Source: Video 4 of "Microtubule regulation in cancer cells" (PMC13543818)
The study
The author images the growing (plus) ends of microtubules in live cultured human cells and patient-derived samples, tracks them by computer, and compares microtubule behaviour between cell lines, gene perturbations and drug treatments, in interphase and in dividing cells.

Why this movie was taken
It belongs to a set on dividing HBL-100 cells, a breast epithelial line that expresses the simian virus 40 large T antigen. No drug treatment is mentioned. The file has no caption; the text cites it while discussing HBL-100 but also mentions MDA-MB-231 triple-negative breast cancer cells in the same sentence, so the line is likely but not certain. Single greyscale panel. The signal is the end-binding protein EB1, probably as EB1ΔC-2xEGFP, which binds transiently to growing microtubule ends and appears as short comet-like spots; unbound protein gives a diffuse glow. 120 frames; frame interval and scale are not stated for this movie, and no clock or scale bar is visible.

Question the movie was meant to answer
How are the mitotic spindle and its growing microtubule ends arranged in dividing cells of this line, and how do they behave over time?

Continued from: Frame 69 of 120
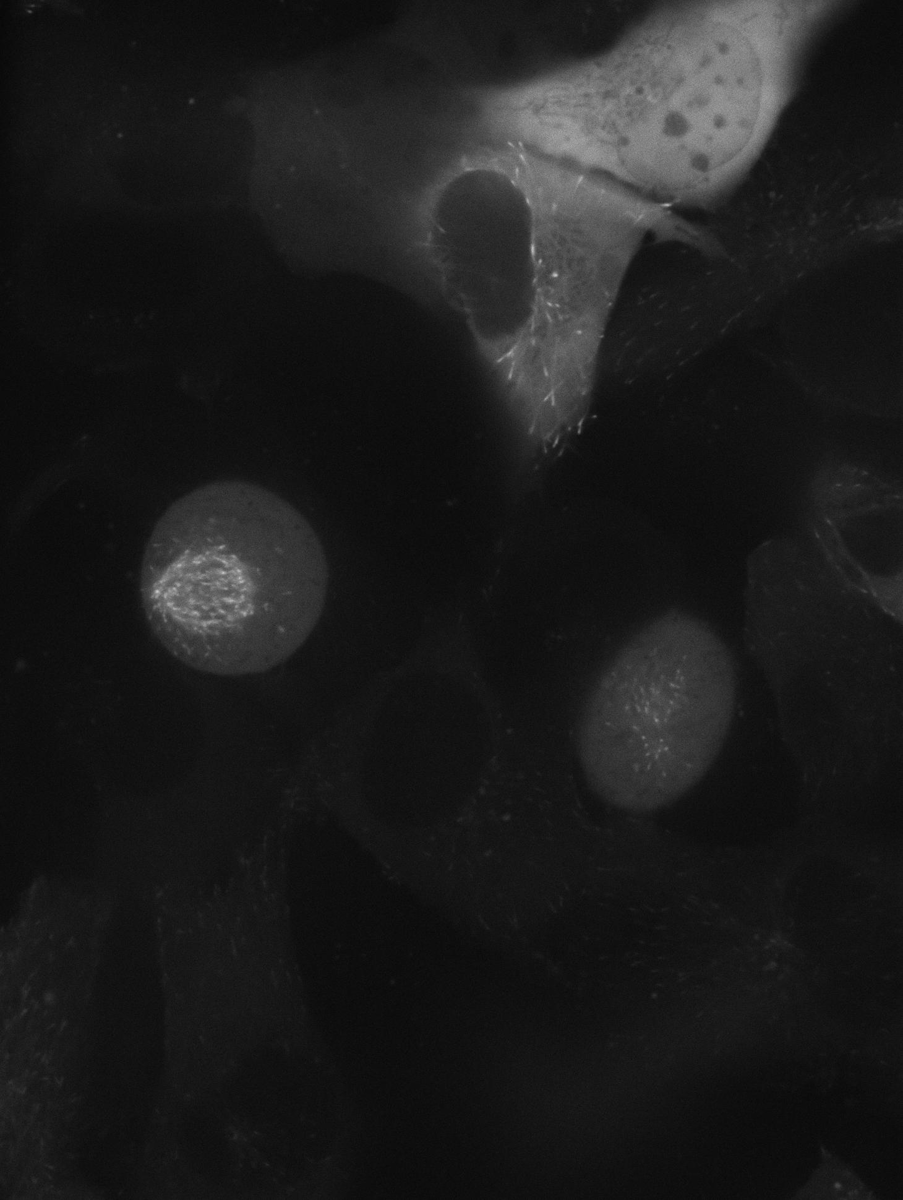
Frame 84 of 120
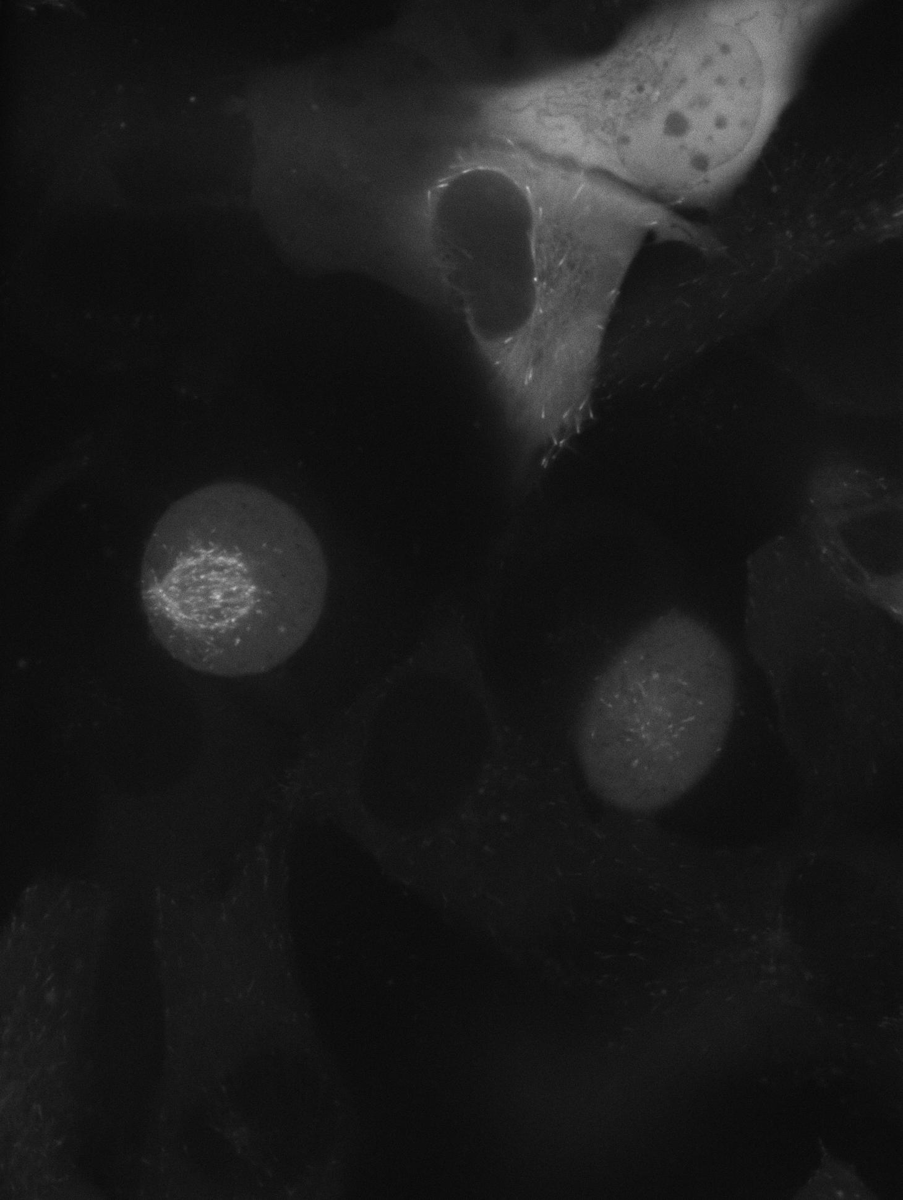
The compact spindle now shows its two-ended organisation most plainly. Its tracks arch from the nearest cortex to the opposite rim; most ends in the cortical half grow inward, and many in the other half grow back to meet them near the middle. In human metaphase spindles, microtubules are nearly parallel close to each pole and mix in polarity toward the chromosome plate (PMC12871229), so this fits a bipolar spindle with one pole held at the cortex and the other at the blunter far rim. The convergence sharpened, then loosened into a mesh, while the bright cortical site remained. No halves separate.

In the oval cell, the two comet groups have merged into a starburst radiating from one central region, which again fits a pole seen nearly end-on, with the other above or below the focal plane.

In the pointed interphase cell, the cohort that set out just below the nucleus advances into the tip, leaving the cytoplasm behind it with fewer comets. Those at the edge form a short, outward-pointing row. The tip does not clearly advance, so most of these ends probably stop growing or shrink back once they meet the cortex. Comets now also line the nuclear margin on the side away from the tip, so ends follow the nuclear surface in more than one direction.

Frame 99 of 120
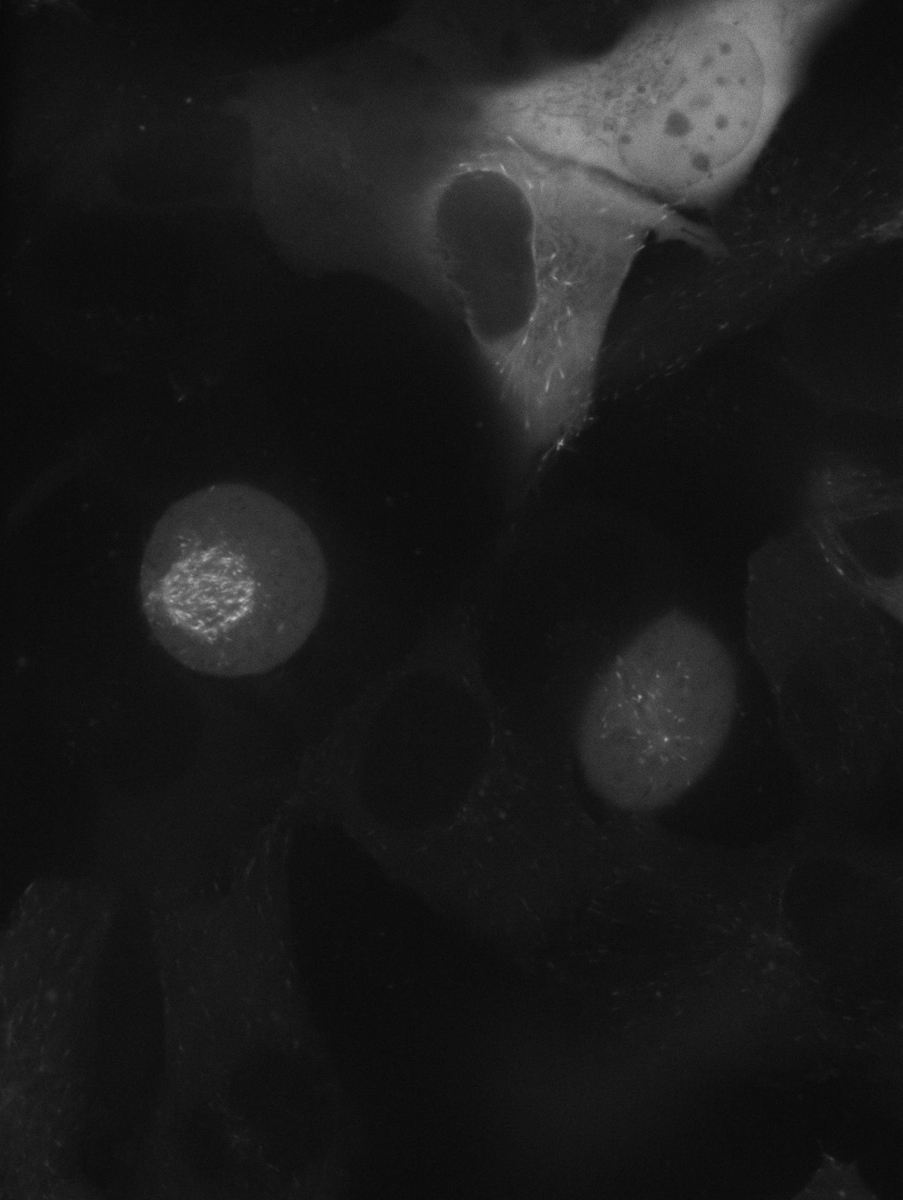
In the oval cell, growing ends begin to gather around one site. The starburst breaks up, and a bright spot appears just off the cell's centre, on the side away from its pointed end, with short comets radiating from it; other ends keep growing outward, some nearly to the cortex. This strengthens the case for a single pole seen close to end-on.

The compact spindle stays off-centre at the same size, but its long tracks bowing around the interior give way to a dense mesh of short, mostly oblique comets. Convergence at the nearest cortex looks weaker, yet ends in that half still grow inward and most of the few followed in the far half grow back, so both proposed poles probably remain. Neither cell shows anaphase separation.

In the pointed interphase cell, the row of growing ends at the tip dims and then partly refills as another group of ends advances through the cytoplasm below the nucleus. Beyond this row a thin, dim fringe now creeps outward by a few per cent of the rounded cell's width. Growing ends had been arriving since the start without such a change, so something else, probably actin, drives it. Comets on the nuclear margin away from the tip have thinned, while many crowd the cytoplasm beside the nucleus, consistent with the suspected organising centre there.

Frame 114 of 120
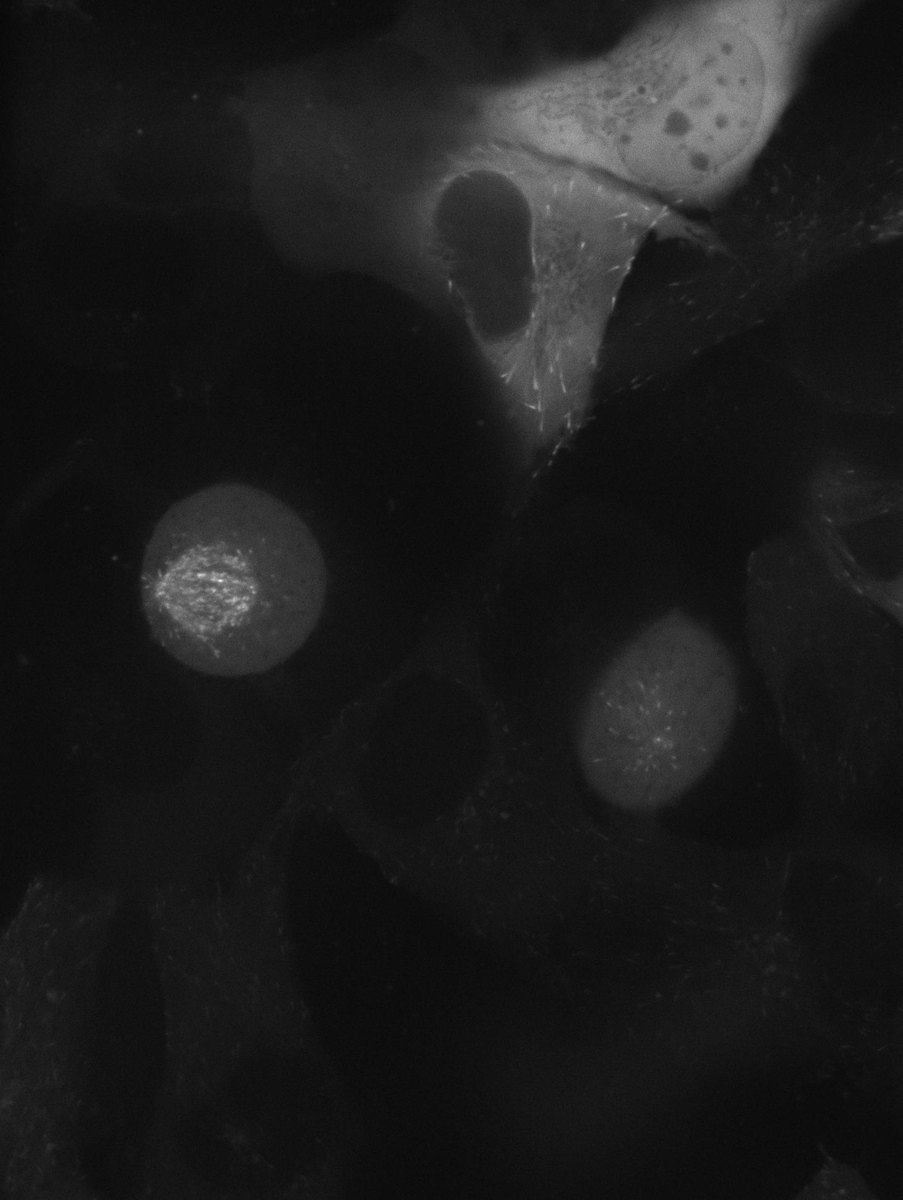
In the pointed interphase cell, microtubules grow outward on several sides at once. A fan of long comets below the nucleus advances toward the tip, while others approach the far and outer margins. The region beside the nucleus holds fewer comets than before, as if a cohort has left it, which strengthens the case for an organising centre there. The leading comets of the fan remain behind the edge row, which lines up with comets bordering the dim neighbouring cell; the row's comets are much brighter than that cell's, so most still probably belong to the pointed cell. Beyond the row, the dim fringe has crept a little further outward while the fan was still on its way.

The compact spindle regains crosswise tracks that bow around its interior and converge at the same nearby cortex. Ends in that half mostly grow inward, and those in the far half grow back toward the middle, so growth from two opposite poles persists through the earlier mesh phase. In the oval cell, the bright site just off centre persists and short comets radiate from it in all directions, so a pole seen nearly end-on is now the best reading. Neither cell shows separating halves.

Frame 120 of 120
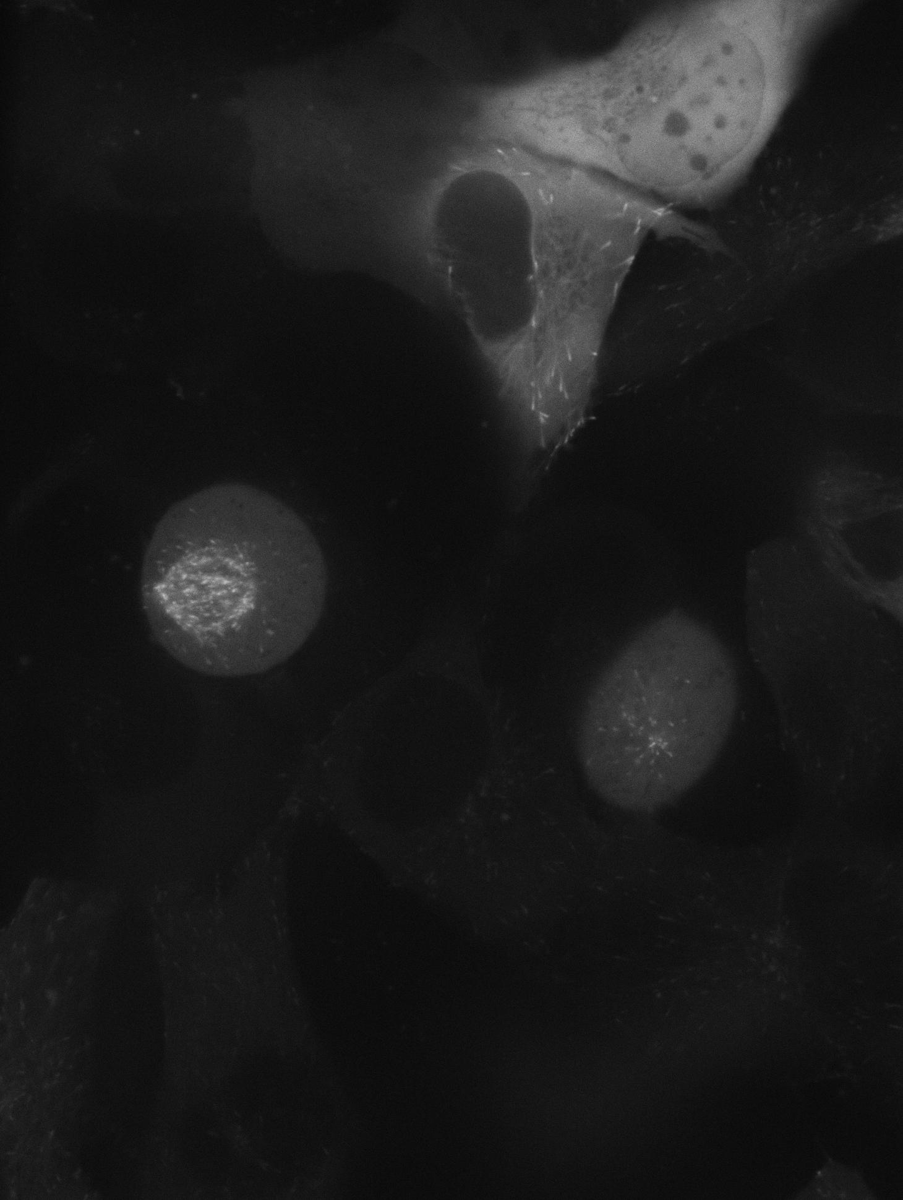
Over this last interval, the oval cell's growing ends tighten around the site they already surrounded. Several bright comets now cluster there, just off centre on the side away from the cell's pointed end, and ends continue to grow out from it. A spindle pole seen nearly end-on explains both the cluster and the outward growth better than chance overlap of comets.

The compact spindle loosens its crosswise tracks into a denser mesh with short comets around its rim, yet remains sharply tapered at the nearest cortex. Ends in its two halves still mostly grow toward each other, so both poles probably stay put while internal ends turn over. Neither cell shows separating halves, so across the whole movie growth renewed both spindles without visible anaphase.

In the pointed interphase cell, the leading comets of the fan move closer to the tip, while several near its inner margin fade, probably through pausing, shrinkage or leaving focus. The edge row stays filled with comets, and the dim fringe beyond it holds the position it had reached.

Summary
Microtubules grow at their plus ends, and EB1 marks each end only while it grows, so the comets report assembly rather than the whole polymer. Two rounded cells appear to be in mitosis throughout the 120 frames (interval not stated). In one, growing ends pack a compact, off-centre spindle. Its look alternates between a mesh (frames 1, 30, 99) and tracks converging at one cortical site (19, 57, 69, 84, 114), but its growth keeps one layout: in the half near the cortex 102 of 141 tracked ends move inward, and in the far half 69 of 88 move the opposite way, back toward the middle. Growth thus starts at two opposite ends, while size and position hold. In the oval cell, sparser ends grow outward from a site near the cell's centre, which becomes a bright focus from about frame 97.

In the pointed interphase cell, growing ends emerge from a region beside the nucleus, follow its margin and advance toward the tip throughout. The tip's bright edge barely moves, but a thin, dim fringe beyond it creeps outward, mainly between frames 87 and 111.

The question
The movie answers this largely for the compact cell. Its spindle is a dense, asymmetrically placed array whose growing ends run from two opposite poles toward the middle: one tapered pole at the nearest cortex (clearest at 84 and 120) and one blunter pole at the opposite rim, about half a cell width away. Beyond the far rim, and along the cortex beside the near pole, sparse, probably astral ends grow outward. The same tracking gave the same opposed pattern in another movie of the set, where both poles are plain. Ends renew continuously without spindle elongation or anaphase. Chromosomes are not labelled, so the stage, prometaphase or metaphase, is unproven. The oval cell probably shows one pole nearly end-on; its second pole is not seen. Opposed growth was not clear in frames 1–19 or 57–69, perhaps because the spindle rocked or too few ends could be followed. Without frame interval and scale, absolute growth rates cannot be given; interphase ends advance about 1% of the rounded cell's width per frame. With two mitotic cells of probable identity, nothing general follows for the line.

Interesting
1. The compact spindle stays close to one cortex from frame 1 to 120, its centre about a quarter of the cell's radius off-centre. In another movie of the set, a bipolar spindle instead shifts across its cell within 60 frames. Unequal cortical pulling could hold it: in other human cells, NuMA recruited to one patch of cortex draws the spindle there through dynein and astral microtubules (PMC6037482). Failed centring is an alternative; a monopolar spindle is now unlikely. I am confident of the position, not the cause. Test with cortical NuMA/dynein markers, then dynein inhibition.

2. EB1 signal fills the nucleus of the brightest interphase cell, outlining dark, probably nucleolar bodies, while the pointed cell's nucleus stays dark. High expression alone does not explain it: in another movie of the set a dimmer cell has a filled nucleus beside a brighter cell with a dark one. Cleaved reporter, a leaky nuclear envelope or protein trapped after division could do so. The difference is clear, the cause unknown. Test by anti-GFP blot, a nuclear-import reporter for envelope integrity, and following cells through mitosis.

3. Growing ends reach the interphase tip from the start, but the dim fringe advances only late, by roughly a tenth of the rounded cell's width. Their arrivals are no more clustered than chance, so the apparent cohorts need no special timing. Actin-driven protrusion independent of microtubule arrival is my guess; a flattening edge coming into focus is another. Confidence is moderate for the advance, low for the cause. Test with an actin label, then low-dose nocodazole to stop plus-end growth while following the fringe.

